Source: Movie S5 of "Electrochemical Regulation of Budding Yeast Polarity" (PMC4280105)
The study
The authors apply external electric fields to budding yeast (Saccharomyces cerevisiae) in microfluidic channels, film where the cells grow, and test mutants, inhibitors and a light-driven ion pump to ask how electrical signals relate to cell polarity.

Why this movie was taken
The cells are wild type apart from overexpressing Ste4p, the G protein β subunit of the pheromone response, which induces mating projections ("shmoos") without added pheromone. They are filmed in a field; a companion movie shows the same kind of cells without one. Single panel, greyscale transmitted light (probably phase contrast), no fluorescent marker. Cells are held in medium with 1% low-melting agarose. The printed + and - with an arrow give the field direction: positive side (anode) left, negative side (cathode) right. Field strength is not given for this movie; the matching figure uses 50 V/cm. 13 frames, printed clock 0 to 192 min, so about 16 min apart if evenly spaced. No scale bar.

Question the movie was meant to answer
Where on their surface do these cells grow, relative to the field, and does the growth site change over time?

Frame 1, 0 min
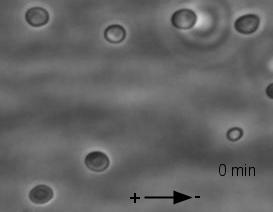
These yeast cells have had their mating pathway switched on from within. Normally pheromone binds a receptor and frees Gβγ (Ste4p-Ste18p) from its Gα. In other work, free Gβγ signals through the MAP kinase Fus3p to arrest cells in G1, and recruits Far1p with Cdc24p to activate Cdc42p locally. Cdc42p then directs actin cables and secretion to one patch, where new membrane and wall yield to turgor and form a projection. Excess Ste4p bypasses the receptor, so no pheromone gradient tells the cell where to grow; internal bud-site landmarks or spontaneous Cdc42p clustering would ordinarily choose.

The field supplies an outside direction. It should hyperpolarise the membrane facing the anode and depolarise the one facing the cathode, by roughly 20 mV at each pole if it is 50 V/cm, and might also drag charged surface proteins. Because wall growth is largely irreversible, each cell's outline will record where its growth site has been.

At 0 min the cells are well separated, round to slightly oval and unbudded, with no projection toward either electrode. That fits G1 arrest before visible polarised growth, though one frame cannot prove arrest, and Cdc42p could already be clustered unseen. The much smaller cell may be a young daughter, or simply one cut by the focal plane differently.

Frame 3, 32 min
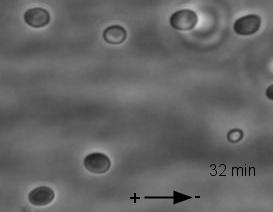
The larger cells are growing without dividing, and they add surface unevenly. Over 32 min they lengthen by about 6-8% along the field axis, while their width across it hardly changes. No cell buds, which fits Gβγ-driven G1 arrest: biosynthesis and turgor continue while cell-cycle entry is blocked.

The extra length appears at both the anode- and cathode-facing ends, only slightly at each, so no cell has clearly chosen an electrode. Secretion is probably still spread over broad caps, or Cdc42p patches may be wandering or competing, with the field biasing wall expansion toward its axis before one site wins. Outlines alone cannot separate these possibilities.

The smallest cell keeps its size, so the others' enlargement is not a magnification change; it may be metabolically inactive or slow. All cells, including this one, were already slightly wide along the field at 0 min, possibly because the image is stretched, so the change in shape is better evidence than the starting oval.

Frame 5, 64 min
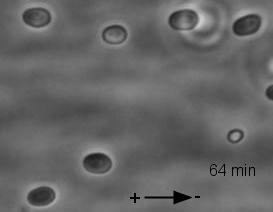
The arrested cells keep growing from both ends at once, so none has yet committed to a single growth site. The six larger cells fully in view gain about 7-11% more length in this interval while their width barely changes. Most share it roughly equally between their two ends; in the two upper cells nearest the cathode, the anode-facing end advances about twice as far as the other, an early hint of bias. None has a bud, neck or narrow shmoo tip.

Stable side walls argue against simple swelling. Turgor alone stresses the sides of an elongated cell at least as much as its ends, so new membrane and softer wall are probably being delivered mainly to the two caps. Cdc42p could be active at both ends together, or one patch could switch ends faster than the 16-min sampling shows. One-ended growth that pushes a cell back through soft agarose could also look similar.

The upper cell nearest the cathode lengthens along its own axis, about 20° off the field, so alignment with the field is not exact. The smallest cell still does not grow.

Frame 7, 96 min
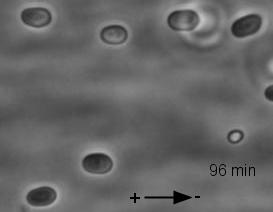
Growth is becoming more uneven between the two ends in half of these arrested cells. All six larger cells in full view lengthen by roughly 6-8%, at a fairly steady pace and with little change in width. In the two upper cells nearest the anode and the upper cell nearest the cathode, the anode-facing end clearly advances more, most strongly in the second cell from the anode. The third upper cell does not follow: its cathode-facing end gains at least as much. The two lower cells still extend about equally. The immobile, non-growing smallest cell argues against image drift, though the differences are small and slight slippage through soft agarose remains possible.

Secretion has probably begun to favour the hyperpolarised side in some cells, without shutting down at the other. Ion transport is one candidate link: in a companion movie, cells lacking the potassium transporter Trk1p form shmoos toward the cathode while wild type grow toward the anode, so ion transport can set the direction. Positive feedback on Cdc42p could then amplify a weak bias. The upper cell nearest the anode has a slightly tapered anode-facing cap, but the caps remain broad and no narrow tip has emerged, so Cdc42p activity is probably still loosely focused, and this bias could yet reverse.

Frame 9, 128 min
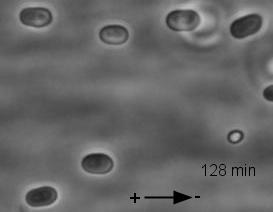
These arrested cells keep extending along the field, but the lead of the anode-facing end is proving patchy. All six larger cells in full view gain another 4-8% in length, with almost no widening. In the upper cell nearest the anode and the two upper cells nearest the cathode, the anode-facing end advances more; the third from the anode, not led from that end in the last interval, now is. The second cell from the anode along the top, the most biased in the last interval, grows about equally at both ends, so its earlier lead was not firm commitment. The two lower cells still extend nearly symmetrically.

Straight, nearly parallel sides between rounded caps now give several cells a capsule form, which supports wall addition at the ends. Cdc42p patches competing for limited Cdc24p and Bem1p usually leave one winner; in other work, raising the amount of key polarity proteins lets several sites coexist (PMC8116050). Here competition may be slow, or activity may alternate between ends. In other work, intermediate pheromone doses give elongated growth rather than shmoos (PMC5546706); moderate Gβγ signalling might act similarly here.

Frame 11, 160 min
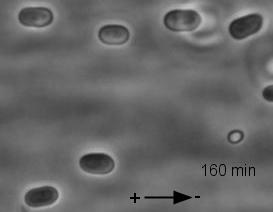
These arrested cells are still building wall at both ends, and the anode-facing lead remains weak and changes from cell to cell. The six larger cells in full view lengthen by about 4-10%, and most hardly widen. The third cell from the anode along the top again advances more at its anode-facing end, and the upper of the two lower cells, symmetric until now, begins to do the same. The two upper cells nearest the anode and the lowest cell extend about equally at both ends.

In the tilted upper cell nearest the cathode, the anode-facing cap is now swelling sideways as well as advancing, and has become wider than the opposite cap. The taper of the upper cell nearest the anode has also filled out. Secretion at these caps is therefore probably spread broadly or moving within the cap, the opposite of focusing into a shmoo tip.

Both caps have advanced over every half-hour so far in nearly every cell, so switching between ends over an hour or more is unlikely; the 16-min steps are too small to judge faster alternation. Two coexisting Cdc42p zones, or one that switches ends within minutes, would fit. Fairly uniform Gβγ activation could sustain both if neither drains the shared Cdc24p and Bem1p. The field would then hold the growth axis while only mildly favouring the hyperpolarised end. Still no narrow shmoo tip, bud or neck appears.

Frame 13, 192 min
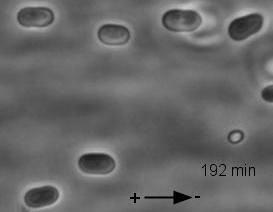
The arrested cells end the movie with both growth zones still working and no winner. All six larger cells in full view lengthen by a further 3-7%, and most hardly widen. The third cell from the anode along the top keeps its lead, its anode-facing cap advancing clearly more than the other. The upper cell nearest the anode grows nearly equally at both ends, as do the second cell and the lowest cell. The tilted cell nearest the cathode keeps its broad anode-facing end.

The upper cell nearest the anode now looks faintly waisted, and the third and tilted upper cells and the lowest cell have a shallow dent along one side, as expected if the middle is old wall that no longer yields while secretion feeds the caps. So the growth sites stay at two opposite ends but do not settle at one over 192 min. In the companion movie of Ste4p-overexpressing cells without a field, growth instead moves around the surface: one cell elongates for about 80 min, then fills out elsewhere until it is nearly round by 168 min. Gβγ active all around the membrane therefore probably lets sites arise anywhere, and the field probably confines them to its two poles, with hyperpolarisation giving only a modest anode bias. Neither Cdc42p nor membrane potential is measured here. No bud or narrow shmoo tip ever forms.

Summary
Excess Ste4p supplies Gβγ without pheromone, probably holding these cells in G1 while leaving growth and Cdc42p-directed secretion active. No bud, neck or narrow shmoo tip is seen in the six larger cells fully in view. They begin round to oval and unbudded at 0 min, are visibly longer by 64 min, blunt-ended and increasingly parallel-sided by 96 min, and clear capsules by 160-192 min. Their extent along the field rises by about 39-54% overall while most hardly widen, so new wall must be added mainly at the caps. Both ends advance.

Individual intervals made the anode-facing lead look patchy, but the totals show it better. In the four upper cells that end has moved roughly 1.5-2 times as far as the other; the two lower cells are nearly symmetric. Probably Cdc42p is active at both poles, or alternates quickly, with hyperpolarisation favouring one. Neither Cdc42p nor voltage is measured. The smallest cell does not grow.

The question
The cells grow at two opposite, broad ends lying roughly along the field, with a modest net preference for the anode-facing end in the upper four. Growth does not move from one electrode-facing end to the other: both caps advance between 0 and 64 min and still do so between 160 and 192 min, although the lead varies between cells and intervals. Comparing 0, 96 and 192 min shows this best.

The companion movie without a field supports the field as the cause of this axis. There, Ste4p-overexpressing cells grow at successive places around the surface: one reaches a length-to-width ratio of about 1.5 at 84 min and returns to nearly round by 168 min as growth moves. Here the ratio rises to 1.5-1.8 and stays. The answer is still partial: outlines cannot exclude rapid switching, the non-growing cell shifts slightly toward the cathode, so slippage may hide a small anode lead in the lower cells, and all cells were already oval at 0 min.

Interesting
First, the tilted upper cell nearest the cathode grows along an oblique axis, about 17° off the field at the start and 26° at the end, and its anode-facing cap broadens from 128 min. Initial shape or internal landmarks may compete with the field, or the growth site may wander within the cap. I am sure of the tilt, unsure of the cause. Rotating the field after loading, with and without *RSR1*, would test this.

Second, length increases almost linearly: the upper cell nearest the anode gains similar amounts in 0-64 and 96-160 min. At near-constant width, this suggests that secretion or wall synthesis at fixed-size caps limits growth, rather than total cell mass. Cells elongating in intermediate pheromone also gain mass linearly (PMC5546706). Confidence is moderate, with few cells, and exponential growth fits some of them as well. Imaging exocyst and Fks1p while measuring volume would test it.

Third, blunt two-ended growth replaces pointed shmoos. In companion movies, wild-type cells given pheromone in a field form one tapered projection toward the anode, so the field itself does not cause two ends; receptor-independent Gβγ, active all round, probably does. The contrast is clear; the mechanism is a guess. Titrating Ste4p while imaging Cdc42-GTP, with and without the field, would show whether two zones coexist or alternate.

